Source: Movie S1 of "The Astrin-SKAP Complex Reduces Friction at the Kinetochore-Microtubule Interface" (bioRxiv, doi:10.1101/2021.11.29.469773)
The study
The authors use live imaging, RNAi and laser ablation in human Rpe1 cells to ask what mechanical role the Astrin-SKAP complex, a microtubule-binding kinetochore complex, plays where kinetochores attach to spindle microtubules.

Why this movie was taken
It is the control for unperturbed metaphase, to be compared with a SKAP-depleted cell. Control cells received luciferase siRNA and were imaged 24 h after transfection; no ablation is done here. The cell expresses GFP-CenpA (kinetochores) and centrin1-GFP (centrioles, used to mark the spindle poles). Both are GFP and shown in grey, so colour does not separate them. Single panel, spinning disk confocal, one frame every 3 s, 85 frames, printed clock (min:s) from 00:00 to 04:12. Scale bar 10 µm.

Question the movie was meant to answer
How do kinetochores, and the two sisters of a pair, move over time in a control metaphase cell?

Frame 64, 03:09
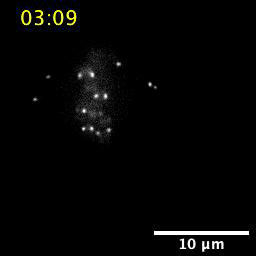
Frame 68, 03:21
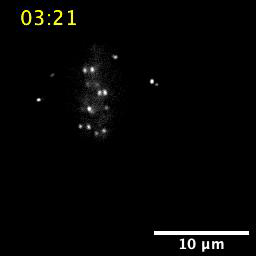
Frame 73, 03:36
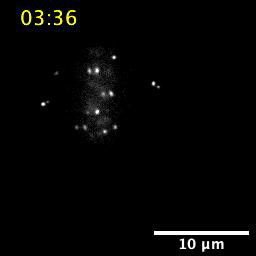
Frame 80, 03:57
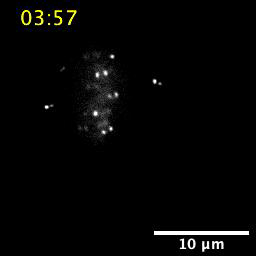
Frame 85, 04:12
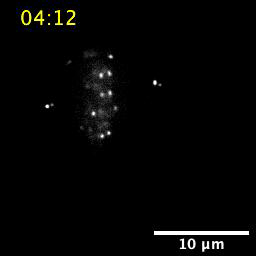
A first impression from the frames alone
The unpaired spot makes a long, nearly radial retreat from its pole and looks elongated. Seen: after wandering both ways, the spot goes from about 2.7 µm from its pole at 03:06 to about 5.1 µm at 04:12, roughly 2 µm/min. Its bearing from the pole, relative to the spindle axis, changes little (roughly 55 to 50 degrees), so it moves outward along a near-radial path. Part of the separation comes from the pole's own movement. From about 03:21 it looks elongated, roughly along its travel. Known: kinesins and polar ejection forces carry chromosomes away from poles along microtubules. Inference: this could be an unaligned chromosome starting to congress, with two barely stretched sisters, or centrin-containing material on an astral microtubule. The notes argue against poleward transport but do not consider directed outward transport. An uncongressed chromosome would also help explain why no anaphase begins. Blur from a focus change or motion could make the elongation.

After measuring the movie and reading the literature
Lone spot moves away from a spindle pole
In one normal dividing cell, a faint lone spot near a spindle pole wanders for three minutes and then travels steadily outward for about a minute; it is too dim and narrow to look like an ordinary in-focus chromosome attachment point, so a particle of the centriole marker is somewhat more likely than a late-aligning chromosome.

What the spot is cannot be decided here: both markers are GFP, there is one plane and no DNA dye. The brightness test that could be run went against a chromosome. What follows concerns one spot in one control cell; the outward run appears in 1 of 6 movies.

The retreat is real. Fitted positions put the spot 2.7 um from its pole at 03:06-03:09 and 5.2 um at 04:12, 2.2 um/min, with 20 of 22 steps outward. The bearing changes only from 57 to 51 degrees, and about 85% of the separation is the spot's own movement. Earlier it wandered like a random walk (MSD exponent 1.0); afterwards the exponent is 1.7 relative to the pole and 1.4 relative to the spindle centre. Short earlier runs were as fast, and a bootstrap gives p of 0.012-0.077 for a window picked afterwards. The persistence is suggestive, not proven. Its net approach to the plate is modest.

The spot also lengthens, axis ratio 1.3 to 1.8, while a centriole stays at 1.2-1.25, so blur is unlikely. The long axis matches travel only late and is never radial, which corrects the first reader.

Identity is the weak point. The spot carries about 30% of the signal of a bright kinetochore (256 fits) and is narrower, whereas dim kinetochores are broad. Fitted as two points, it is 0.26 um apart, at most 0.33; control sisters without tension sit about 0.73 um apart (Fig 2E). Only a steep tilt would reconcile these. These points favour centrin material, which I put at 48%.

For a chromosome (37%): Fig 1B, from the same cell, shows a faint strand rising from the spot, and the movie has haze there in 9 of 9 early frames and 5 of the next 9. But it then falls to 1 of 8, 4 of 8, 2 of 27 and 3 of 24, so it may belong to a plate chromosome. The speed fits kinetochores but does not identify them. The driving force is untested in either case.

S2 has a similar faint spot that drifts poleward; the other four movies, viewed but not tracked, show no clear equivalent. The paper displays the spot in Fig 1B without comment in the text I read. Control cells take about 25 min to reach anaphase (Fig 2C), so its absence in 4 min explains nothing. The nearest opened paper, PMC12540835, describes polar chromosomes congressing in cells with the same markers; only this single unexplained track is new.

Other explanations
1. Uncongressed chromosome starting to congress, about 37% (lowered from 55% after). For: 2.2 um/min lies near the paper's control values (1.8 oscillating, 2.8 back kinetochore); Fig 1B, from this cell, shows a faint strand of about 3 um rising from the spot; movie haze at that place exceeds the mirror position in 9 of 9 frames (f1-9), 5 of 9 (f10-18). Against: 1 of 8 (f19-26), 4 of 8 (f27-34), 2 of 27 (f35-61), 3 of 24 (f62-85), so the strand does not stay with the spot and may be an arm of a plate chromosome; dim yet sharp; spacing too short unless the sisters are tilted by 60 deg or more (inference).
2. One kinetochore with its sister out of plane (mono-oriented or merotelic), centromere stretched, about 8%. Same brightness objection.
3. Random wandering, pole motion or z change as the cause of the run, about 5%. The pole gives about 15%, but bootstrap p reaches 0.077 and 3D distance is unknown.
4. Motion or focus blur as cause of elongation, about 2%: stable centriole control; smear over a full 3 s at 2-3 um/min is at most 0.15 um.

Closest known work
PMC12540835 (opened, passages; nearest): RPE-1 centrin1-GFP/CENP-A-GFP polar chromosomes, slow then faster congression with growing sister distance and turning toward the spindle axis; persistently polar chromosomes nearly absent in controls. Same markers and outward movement; here one unidentified dim spot, single plane, spacing below rest length, no CENP-E perturbation.
PMC9101661 (opened, passages): review of polar chromosomes and ejection forces; no such case.
Not opened, abstracts only: PMC4742958 (Kid/NuSAP ejection force), PMC5372006 (congression review), PMC3698172 (excess centrin foci).
What is left as new: only one uncatalogued track in a published control movie.

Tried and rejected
Pole motion as main cause (about 15%). Blur as cause of elongation. Elongation aligned with travel or radius throughout. Unusual speed. My own first preference for a chromosome (55%), lowered after brightness, width, spacing and frame-by-frame haze tests. The first haze control locked onto the wrong place and is not used; the mirror control in a check is itself contaminated in f19-26 (1.86). First statistics run failed on a missing frame, redone. No frozen or duplicate frames.

